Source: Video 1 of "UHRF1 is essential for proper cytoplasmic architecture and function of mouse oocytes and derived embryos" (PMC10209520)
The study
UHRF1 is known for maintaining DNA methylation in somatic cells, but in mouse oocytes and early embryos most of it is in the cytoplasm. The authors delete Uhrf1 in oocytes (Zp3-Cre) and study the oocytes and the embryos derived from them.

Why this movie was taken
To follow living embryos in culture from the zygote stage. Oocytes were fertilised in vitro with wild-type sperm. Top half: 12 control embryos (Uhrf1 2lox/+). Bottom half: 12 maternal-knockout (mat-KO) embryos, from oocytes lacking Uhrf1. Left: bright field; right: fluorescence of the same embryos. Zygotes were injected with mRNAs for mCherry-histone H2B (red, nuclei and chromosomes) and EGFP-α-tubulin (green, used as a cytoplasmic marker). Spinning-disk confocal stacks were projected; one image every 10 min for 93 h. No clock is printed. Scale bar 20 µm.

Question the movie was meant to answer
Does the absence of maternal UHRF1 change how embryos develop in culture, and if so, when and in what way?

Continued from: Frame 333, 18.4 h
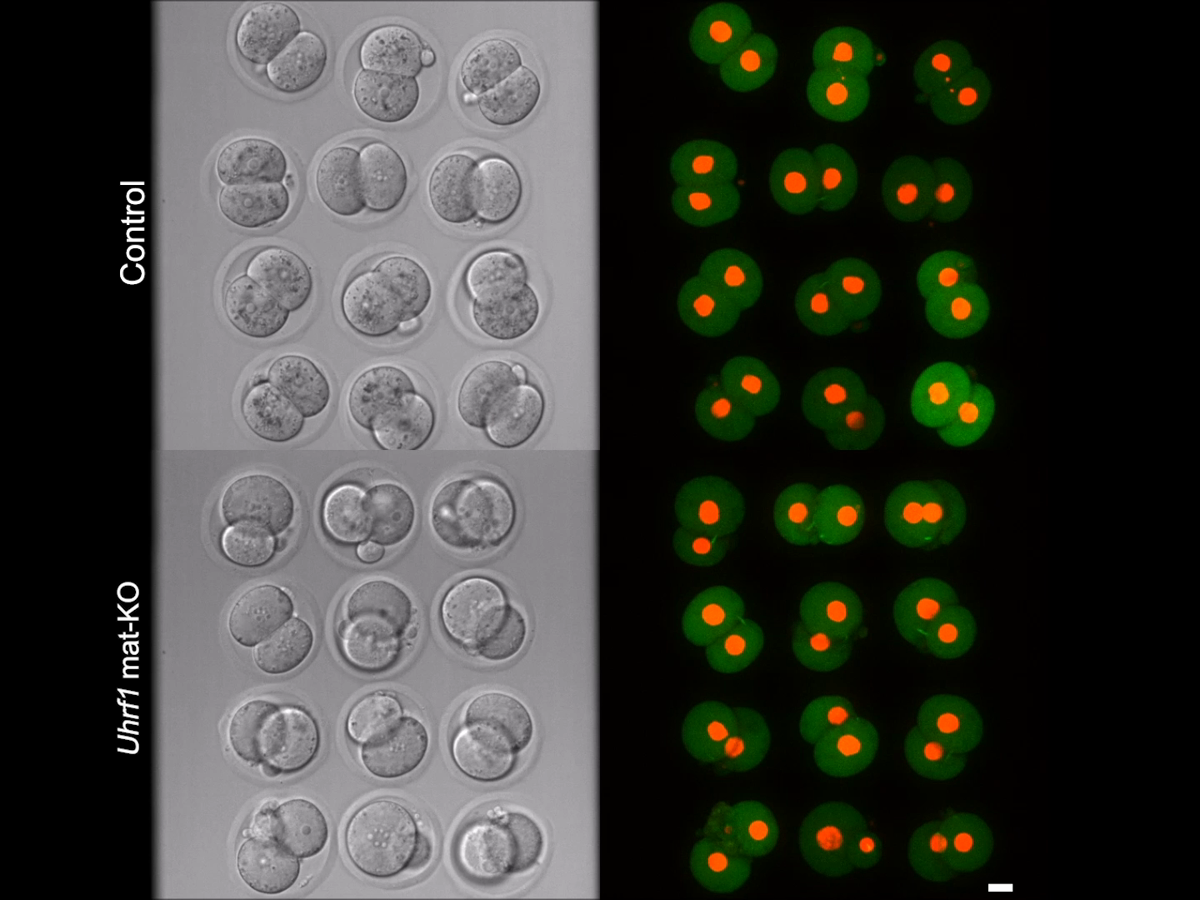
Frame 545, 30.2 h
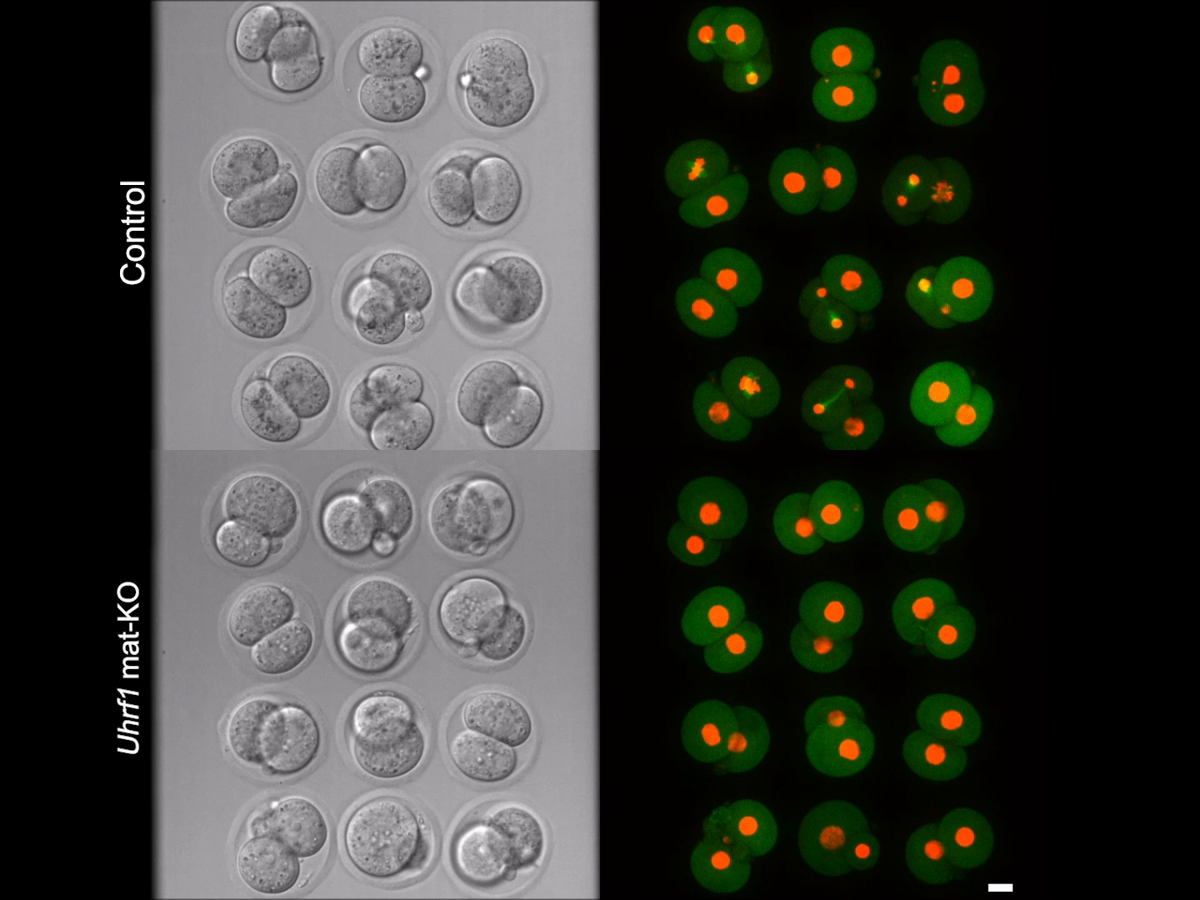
Control embryos have begun second mitosis, while mat-KO embryos remain in two-cell interphase. Condensed chromosomes show first in one control blastomere by 27.7 h, and by 30.2 h seven controls are dividing or already three-cell, against none of 12 mat-KOs. Sister blastomeres divide out of step: one control has two new daughter nuclei beside a sister with scattered, condensed chromosomes. Such asynchrony is normal in mouse.

These leading controls therefore spend roughly 18-20 h between mitoses, mostly in what is known to be a long G2. Mat-KO nuclei stay intact and uncondensed, so the difference lies before mitotic entry. Their later first cleavage, by less than an hour on average, could explain only a small part of it; incomplete genome activation or a replication/DNA-damage checkpoint are untested alternatives. Five controls are also still waiting, so this is a delay, not yet arrest.

Most waiting control nuclei are now round, weakening my nuclear-shape contrast. The missegregating control loses its clear cell boundary and its nuclei draw together, possibly through furrow regression.

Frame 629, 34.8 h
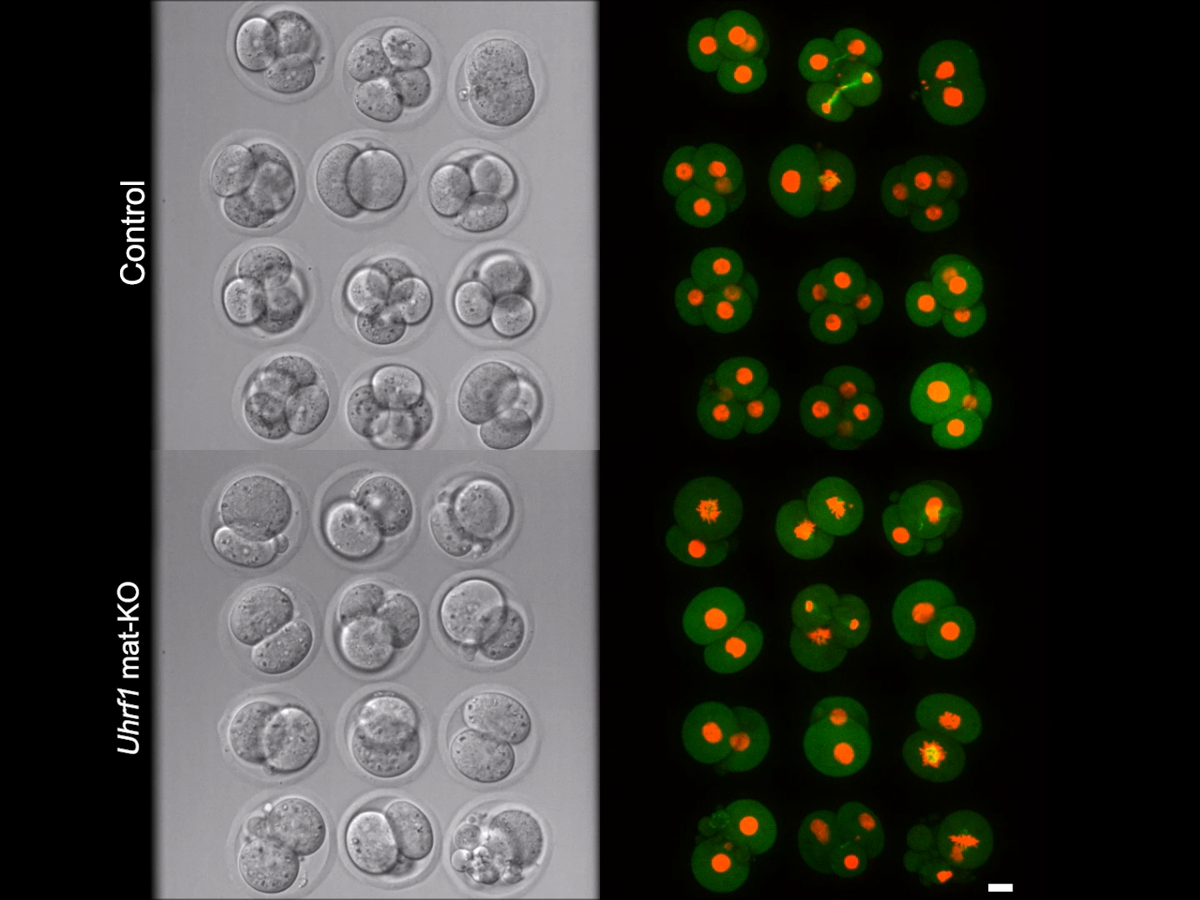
The mat-KO embryos now reach second mitosis, so loss of maternal UHRF1 delays entry rather than blocking it in every embryo. Their first condensed chromosomes appear by 32.3 h, against 27.7 h in controls, and by 34.8 h seven of 12 have entered mitosis, the count controls reached at 30.2 h. That lag of about 4.5 h far exceeds the one at first mitosis. The second interphase itself is longer: about 22 h or more in these mat-KOs, against 19-20 h in most controls. Slow replication, checkpoint signalling or poor genome activation could each hold back mitotic entry.

Nine controls are four-cell or completing that division; one is three-cell, one is just condensing chromosomes, and the missegregating embryo remains in interphase. No mat-KO is four-cell. In three, one blastomere has divided, including the very unequal embryo, whose large cell can therefore still cleave.

One mat-KO throws out a cluster of cytoplasmic fragments while one blastomere's condensed chromosomes collapse into a compact body, without two clear daughters. Another forms smaller blebs around division. Mitotic cortical instability is likely, with abnormal contractility or cytoplasmic organisation as possible causes.

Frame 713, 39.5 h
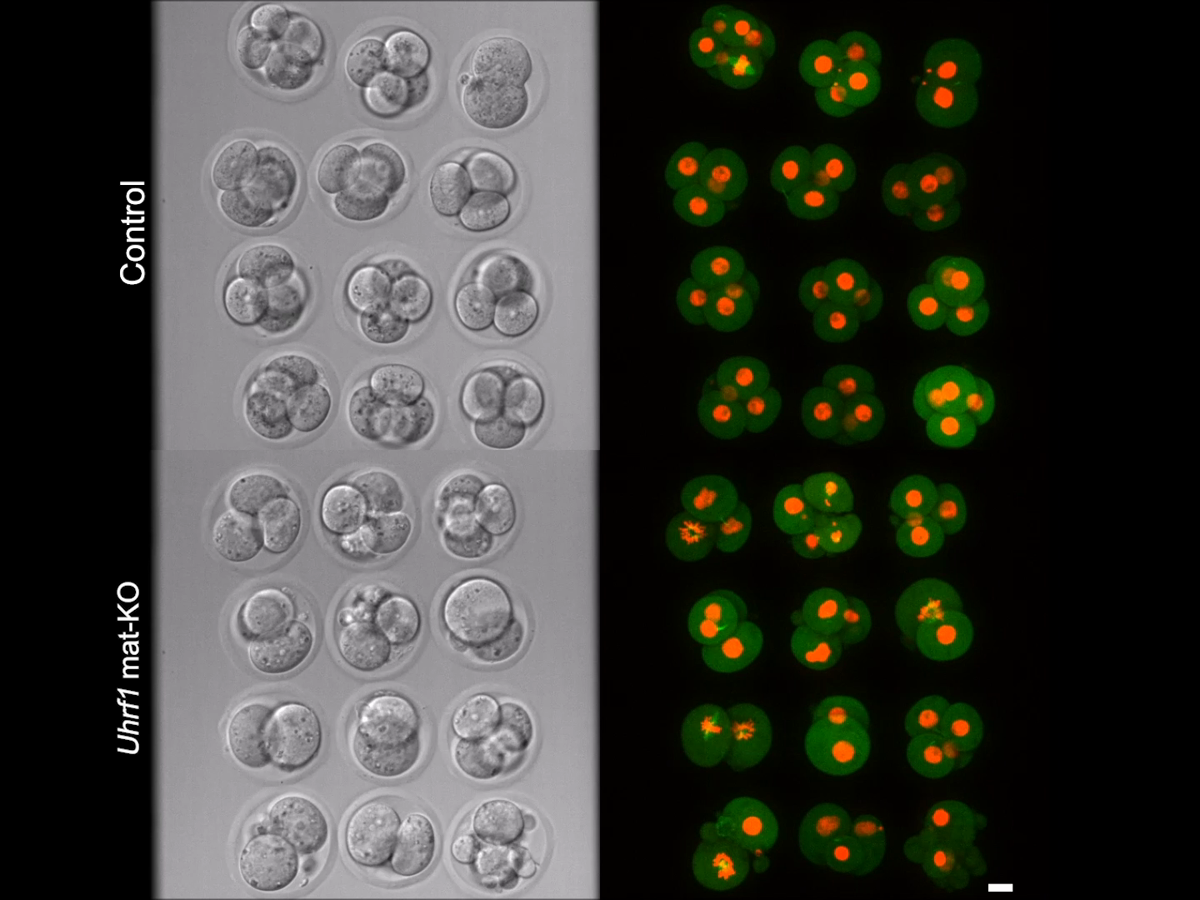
The mat-KO embryos are now mostly in second mitosis, and some are slow to leave it as well as slow to enter: 11 of 12 have entered by 39.5 h, but only two are clearly four-cell. One blastomere keeps condensed chromosomes, some stray, from about 34.8 h until its sets separate at 39.5 h. Controls dividing in this interval finish in about two hours or less, as do some mat-KO cells, so the trait is variable. Checkpoint delay over poorly attached chromosomes is possible, but this checkpoint is reported to be inefficient in mouse two-cell embryos (PMC10965688); damaged or under-replicated DNA could also cause it.

Two mat-KO cells leave mitosis undivided amid new fragments. One re-forms a single lobed nucleus by 37.2 h. The other, in the embryo that fragmented earlier, stays condensed for about four hours, then bursts into fragments at 38.0 h and keeps one nucleus. Failed chromosome separation or mitotic slippage probably leaves both polyploid.

Eleven controls are at least four-cell, and one has been in third mitosis since 36.5 h, widening the gap. The missegregating control stays in interphase, but its two lobes are distinct again, weakening my furrow-regression reading.

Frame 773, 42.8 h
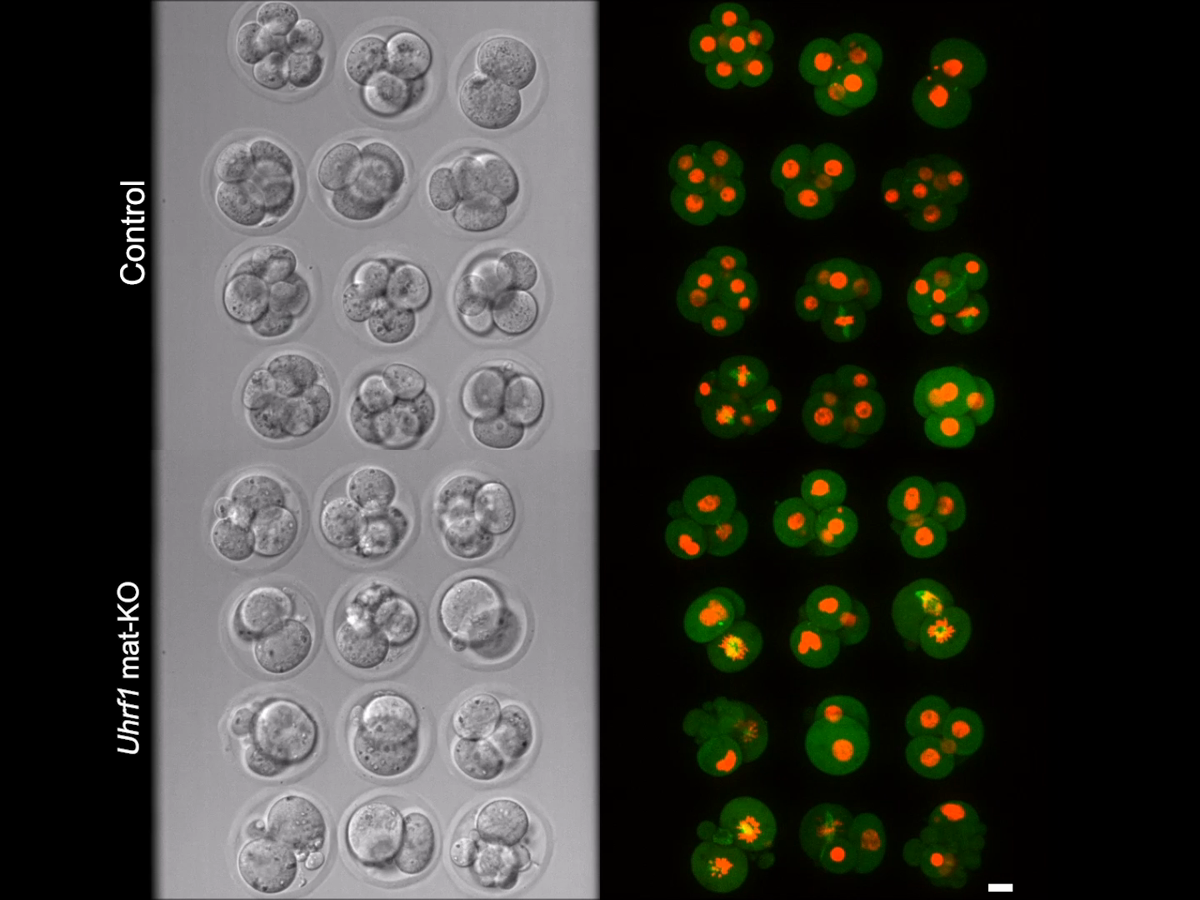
The two groups are now doing different things: controls are running through third mitosis, while most mat-KO embryos are still struggling with second. Eight of 12 controls have begun third cleavage, and the leader has about seven nuclei. In several of their cells, chromosomes go from plate to separated sets within about 30 min. Among mat-KOs, only the very unequal embryo is reaching this round, as one daughter of its large cell condenses at about 42.6 h.

Two long-condensed mat-KO cells end with a single lobed nucleus, one by 41.0 h as its embryo sheds fragments, the other by 41.7 h. In the second, two masses briefly separate at 41.3 h and then merge while a small lobe of cytoplasm is pinched off. That is a failed division rather than simple slippage, with a polyploid nucleus the probable result. Cells in two other embryos have stayed condensed for about five hours despite assembling tubulin-rich spindles, consistent with but not proof of checkpoint delay. The slow blastomere that separated at 39.5 h now has small H2B bodies beside its daughter nuclei, probably micronuclei from missegregation. One mat-KO remains in two-cell interphase, as does the missegregating control.

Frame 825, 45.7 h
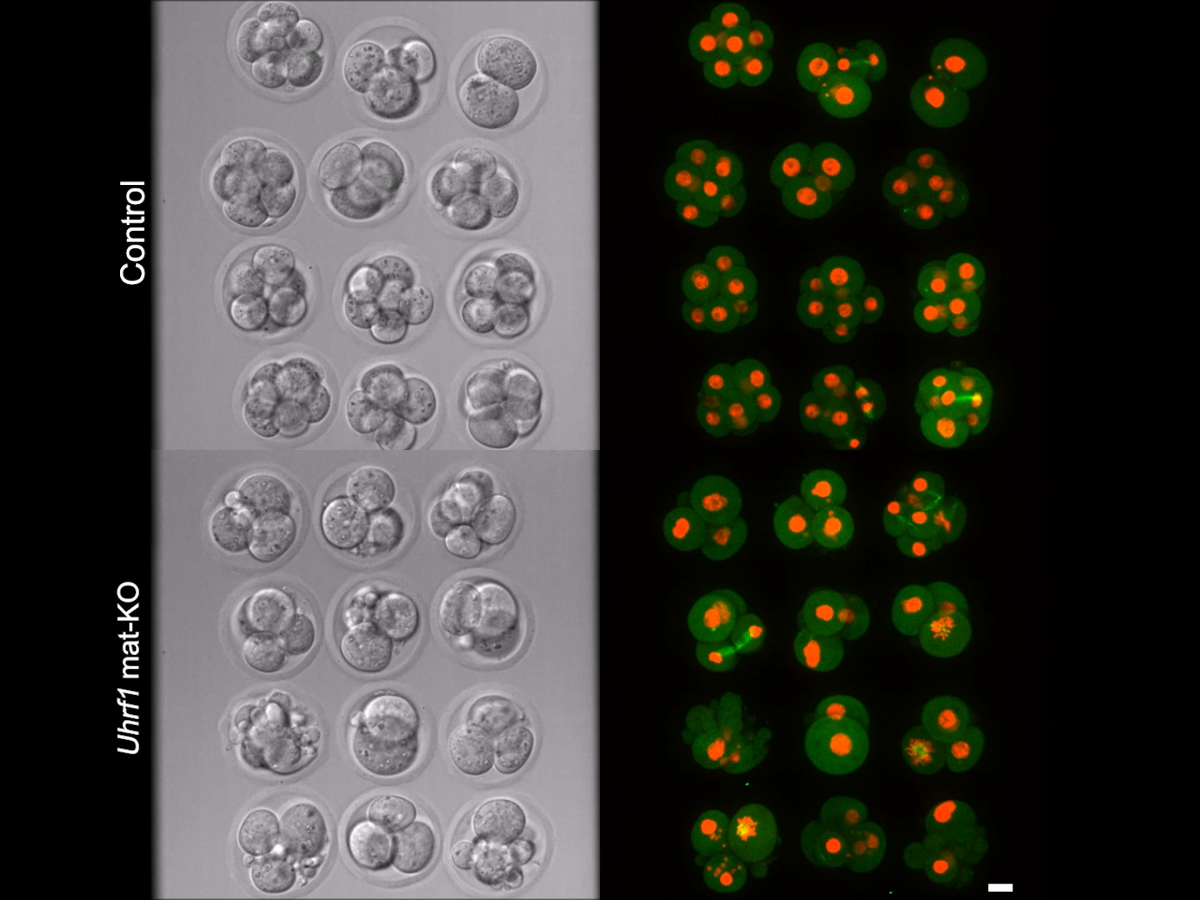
Mat-KO embryos are diverging among themselves: three have now started third cleavage while others leave a protracted second mitosis with damaged genomes. In the very unequal embryo, both daughters of the large cell divide between about 43 and 45 h while the small cell stays in interphase. The two four-cell mat-KOs enter at about 43.8 h and 45.5 h. All are at least 6 h behind the leading control, which entered at 36.5 h. The first four-cell entrant comes from the single-pronucleus egg: two of its blastomeres separate their chromosomes within about an hour, while a third stays condensed for nearly two. Fast mitosis is therefore still possible without maternal UHRF1.

Elsewhere, one long-held blastomere forms a bipolar spindle and splits cleanly by 45.7 h. Another divides but leaves many small H2B bodies in both daughters, probably micronuclei from lagging or broken chromosomes, while its sister remains condensed. A third embryo breaks into many fragments between 45.2 and 45.7 h, as its condensed chromatin collapses, so cortical failure again coincides with faulty mitosis; which causes which is unclear.

Ten controls have now begun third cleavage. One mat-KO and the missegregating control remain two-cell.

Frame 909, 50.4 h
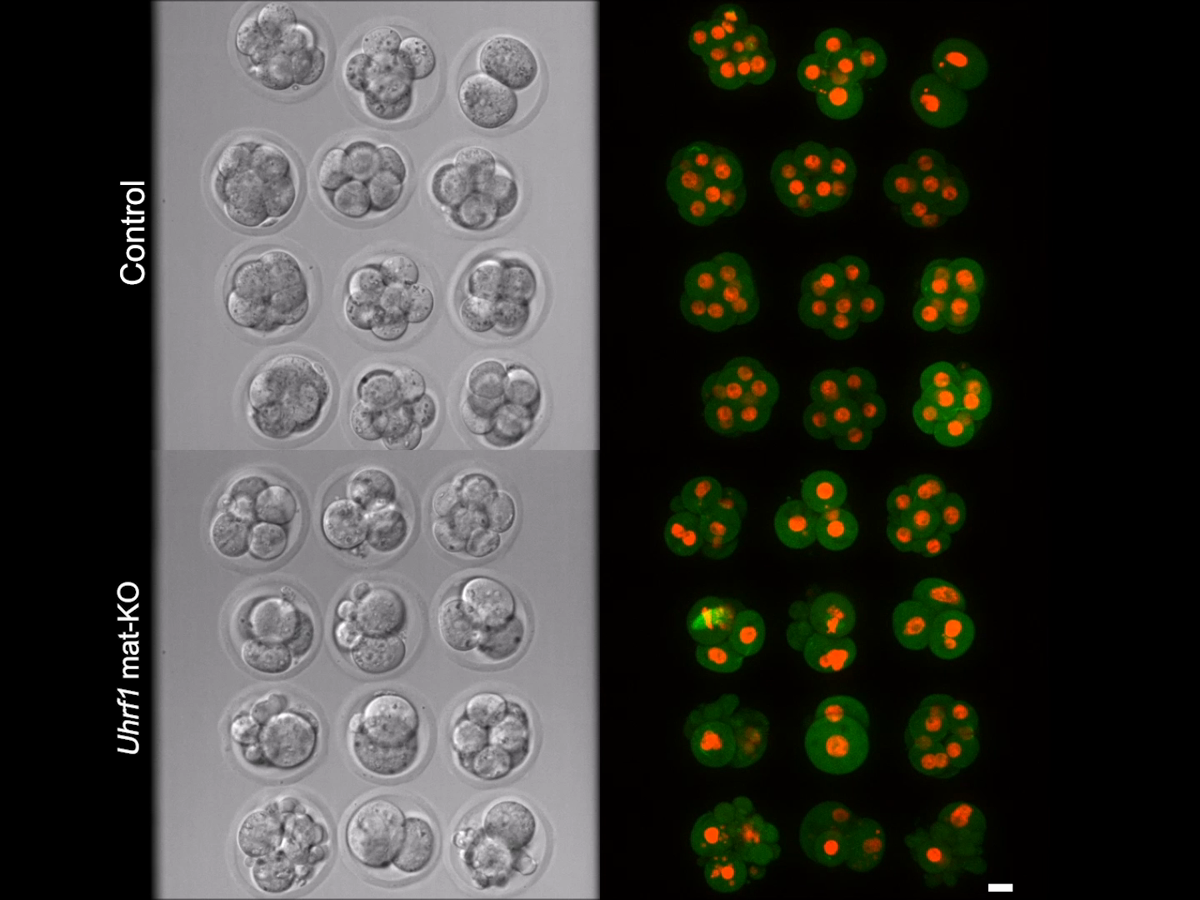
Leading controls are moving beyond simple cleavage: at least three draw their blastomeres together into a smoother outline with blurred cell boundaries, probably early compaction, which in mouse relies on E-cadherin adhesion and cortical actomyosin tension. Another control starts a fourth round, with roughly ten nuclei. Eleven have now begun third cleavage; only the missegregating embryo stays two-cell.

No mat-KO clearly compacts. The two leaders approach the eight-cell stage, and single blastomeres in others also divide or enter mitosis. In one, a cell condenses by 47.3 h and separates its chromosomes by 48.8 h, while its neighbour keeps a lobed nucleus, so the fault is cell-specific.

Elsewhere, prolonged mitosis again ends badly. One blastomere leaves by about 48.8 h with two unequal chromatin bodies apparently in one cell. Another stays condensed until its embryo breaks into fragments between 49.6 and 50.4 h, strengthening the link between fragmentation and faulty mitotic exit. One mat-KO remains two-cell.

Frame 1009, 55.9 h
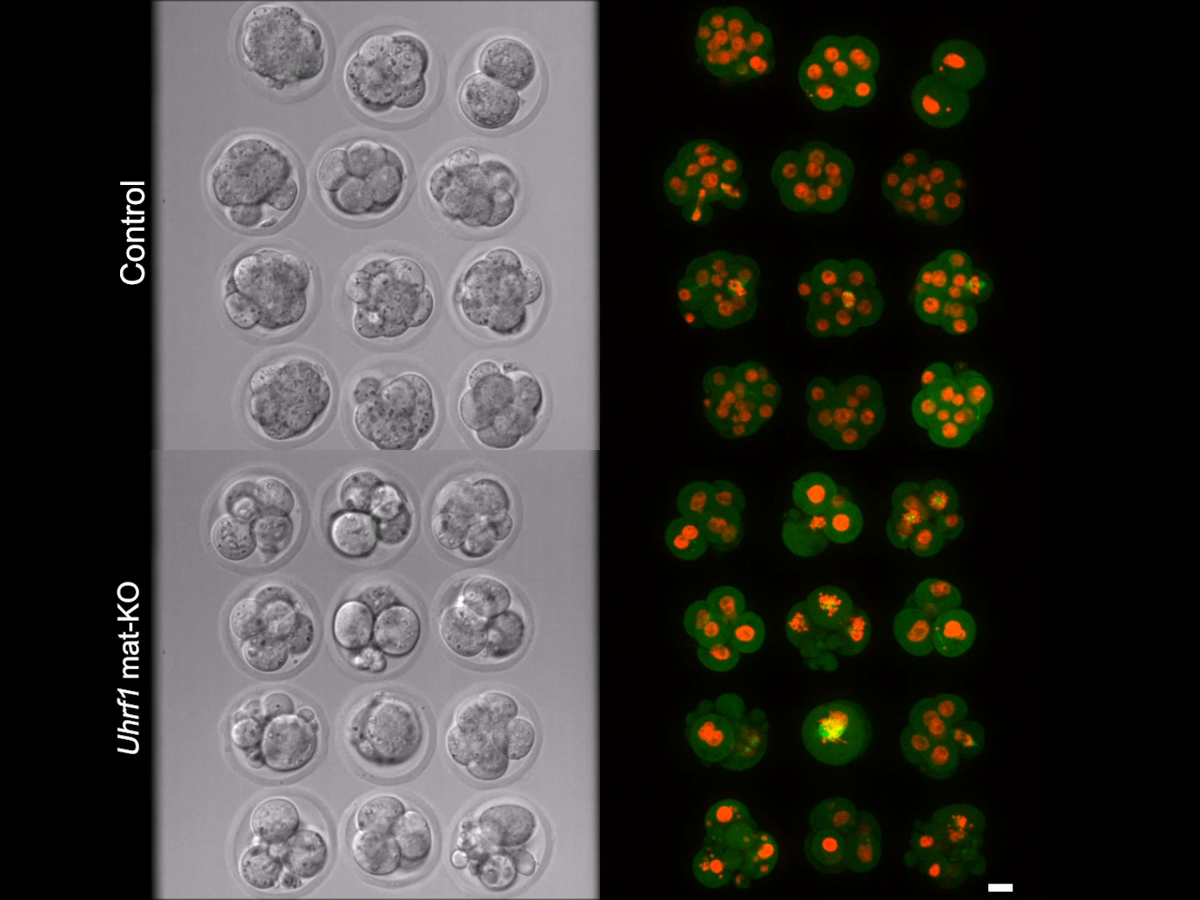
Most controls now combine fourth-round cleavage with compaction, turning separate blastomeres into a cohesive morula. Smooth outlines and blurred cell borders spread through most of the 11 developing controls, even as several still divide. The missegregating control remains two-cell.

The two leading mat-KOs also flatten their borders, suggesting early compaction, and the one with two newly condensed blastomeres is probably entering fourth cleavage. Development this far is possible without maternal UHRF1, though later and in few embryos.

Elsewhere, one blastomere of a four-cell mat-KO divides at about 50.8 h after two hours condensed, giving five cells and beginning its third cleavage. In another embryo a lobed nucleus recondenses by 54.1 h, so faulty exit does not stop cycling, while its neighbour has stayed condensed for about seven hours. A third has a large cell apparently lacking H2B. In the last two-cell mat-KO, one blastomere enters mitosis at about 55.7 h with a bright, tubulin-rich spindle; it overlies its sister, whose interphase nucleus still shows beside the chromosomes.

The embryo I described as breaking apart regains three rounded cells, so its blebbing was partly reversible.

